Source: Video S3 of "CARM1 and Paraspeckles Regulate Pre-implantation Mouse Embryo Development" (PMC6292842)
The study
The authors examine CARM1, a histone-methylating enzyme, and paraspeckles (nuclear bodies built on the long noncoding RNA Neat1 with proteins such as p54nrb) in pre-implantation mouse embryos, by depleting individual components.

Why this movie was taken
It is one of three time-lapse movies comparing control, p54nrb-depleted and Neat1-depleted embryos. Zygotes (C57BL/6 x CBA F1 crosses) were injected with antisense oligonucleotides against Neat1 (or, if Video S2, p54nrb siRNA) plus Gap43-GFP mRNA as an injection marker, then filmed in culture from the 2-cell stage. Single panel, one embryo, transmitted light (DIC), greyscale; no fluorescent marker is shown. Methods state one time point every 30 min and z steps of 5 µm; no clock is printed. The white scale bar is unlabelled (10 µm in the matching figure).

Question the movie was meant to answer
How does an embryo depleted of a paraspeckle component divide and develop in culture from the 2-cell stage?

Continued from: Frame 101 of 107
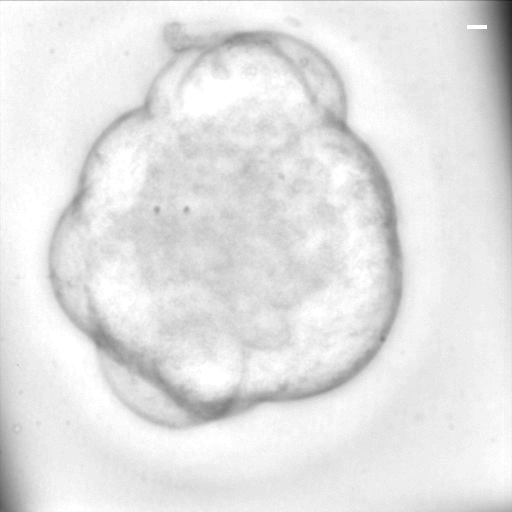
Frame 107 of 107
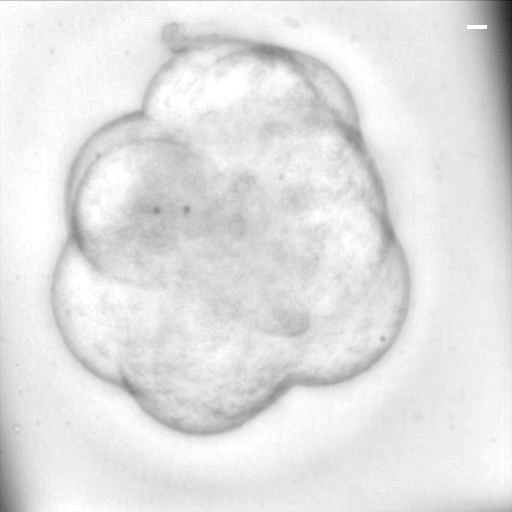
The embryo first tightens, then loosens again as the movie ends at about 53 h. Over the first 2 h, the outward lobe opposite the remnant is drawn back, its two borders converging while the adjoining flank stays smooth. This fits a cell regaining contacts after mitosis, although turning could contribute.

In the last hour, that region swells into one broad lobe and clefts deepen beside it. On one flank a single lobe gains a second, nearly circular outline, faint at first and sharp half an hour later; the opposite flank bulges. The circular cell is about the size of the smaller cells that appeared at 48.5 h, so it has probably just come from fourth cleavage, but no daughters can be securely counted. The rounding has now run for more than 5 h. Other normal embryos commonly spread their 8-to-16-cell divisions over hours, with dividing cells bulging out of the compacted mass (PMC2781390), so gradual loss of compaction is the less likely reading.

The dense oval patch among the cells may be the lost polar body or overlapping cytoplasm.

No blastocoel appears. The companion embryo that was presumably the control had a clear cavity by about 51 h, but some 13 h after its fourth cleavage began; here fourth cleavage began only about 5.5 h ago. The missing cavity therefore reflects an embryo running late rather than one shown to fail at cavitation, and without later frames neither the cause nor an arrest is shown.

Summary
The embryo subdivides a fixed volume by cleavage, then compacts as its cells spread their contacts, which in other embryos depends on E-cadherin and actomyosin tension. Times assume 30 min per frame. The two blastomeres stayed in interphase until the lower one divided at about 13 h and its sister at 14.5 h. This suggests genome activation was sufficient to pass two cells. The four cells repacked within the zona, then waited about 17.5 to 21 h before dividing. The companion embryo that formed a cavity, presumably the control, needed only 13.5–14 h. Three cells divided at 32–32.5 h and the last probably at 34 h, giving eight. Compaction was well under way by 37.5 h and advanced by 41 h, while the cluster turned. From about 47.5 h, cells rounded, bulged out and were replaced by cells about four-fifths as wide, probably an asynchronous fourth cleavage still continuing at 53 h. No cell visibly fragmented and no blastocoel appeared. Overlap makes counts beyond seven uncertain.

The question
The movie answers this partly. An embryo presumed depleted of Neat1 (or p54nrb) cleaves from two to four cells (frames 27–30), reaches probably eight (frames 65–69), compacts (frames 72–83) and probably begins fourth cleavage (frames 96–107). Its main lag is at the 4-cell stage (frames 30–64), about 1.3 to 1.5 times as long as in the presumed control. Later steps come nearly on time for their stage: compaction within about 5 h of the third cleavages, and fourth cleavage after about 14 to 15.5 h against 13 h. The absence of a cavity at frame 107 fits this lag, since the presumed control cavitated some 13 h after its fourth cleavage began and this embryo is only about 5.5 h into its own. The third movie of the set, presumably the other depletion, also stayed at four cells for about 18 to 20 h and showed no cavity by its end. The movie does not show whether the embryo later arrests, forms a blastocyst or allocates inner cells normally. One embryo per condition, matched only by file order and without measured depletion, cannot tie the delay to paraspeckle loss rather than injection, culture, illumination or chance. Another group also reports that Neat1 is not needed for paraspeckle assembly in 2- to 4-cell embryos (PMC11402786).

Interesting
1. The 4-cell blastomeres were delayed together: three divided within about an hour after 17.5 to 19.5 h, the fourth after about 21 h. The other presumed depleted embryo paused similarly. A shared limit, such as slow replication or insufficient embryonic transcripts, could explain this. The lengthening is fairly certain; the cause is unknown. Cell-cycle reporters and EdU pulses in many depleted, control-oligonucleotide and Neat1-rescued embryos would test it.

2. Compaction loosened locally around 48–50 h, recovered, then loosened elsewhere by 53 h. Mitotic rounding is likely, because the new outlines have the size of halved cells, other embryos' blastomeres bulge out when dividing at this stage (PMC2781390), and the presumed control also loosened locally at its fourth cleavage. Weak adhesion exaggerating it remains possible but is not needed. Histone and membrane reporters would confirm mitosis, and contact-angle or tension measurements would test adhesion.

3. Division order was not kept. The lower blastomere divided first at second cleavage, yet a daughter of the later-dividing sister led the third, and a daughter of the first divider was probably last. Timing may therefore be set in each cell rather than inherited, but tracking through repacking makes this tentative. Lineage tracing with a nuclear reporter in many embryos would test it.

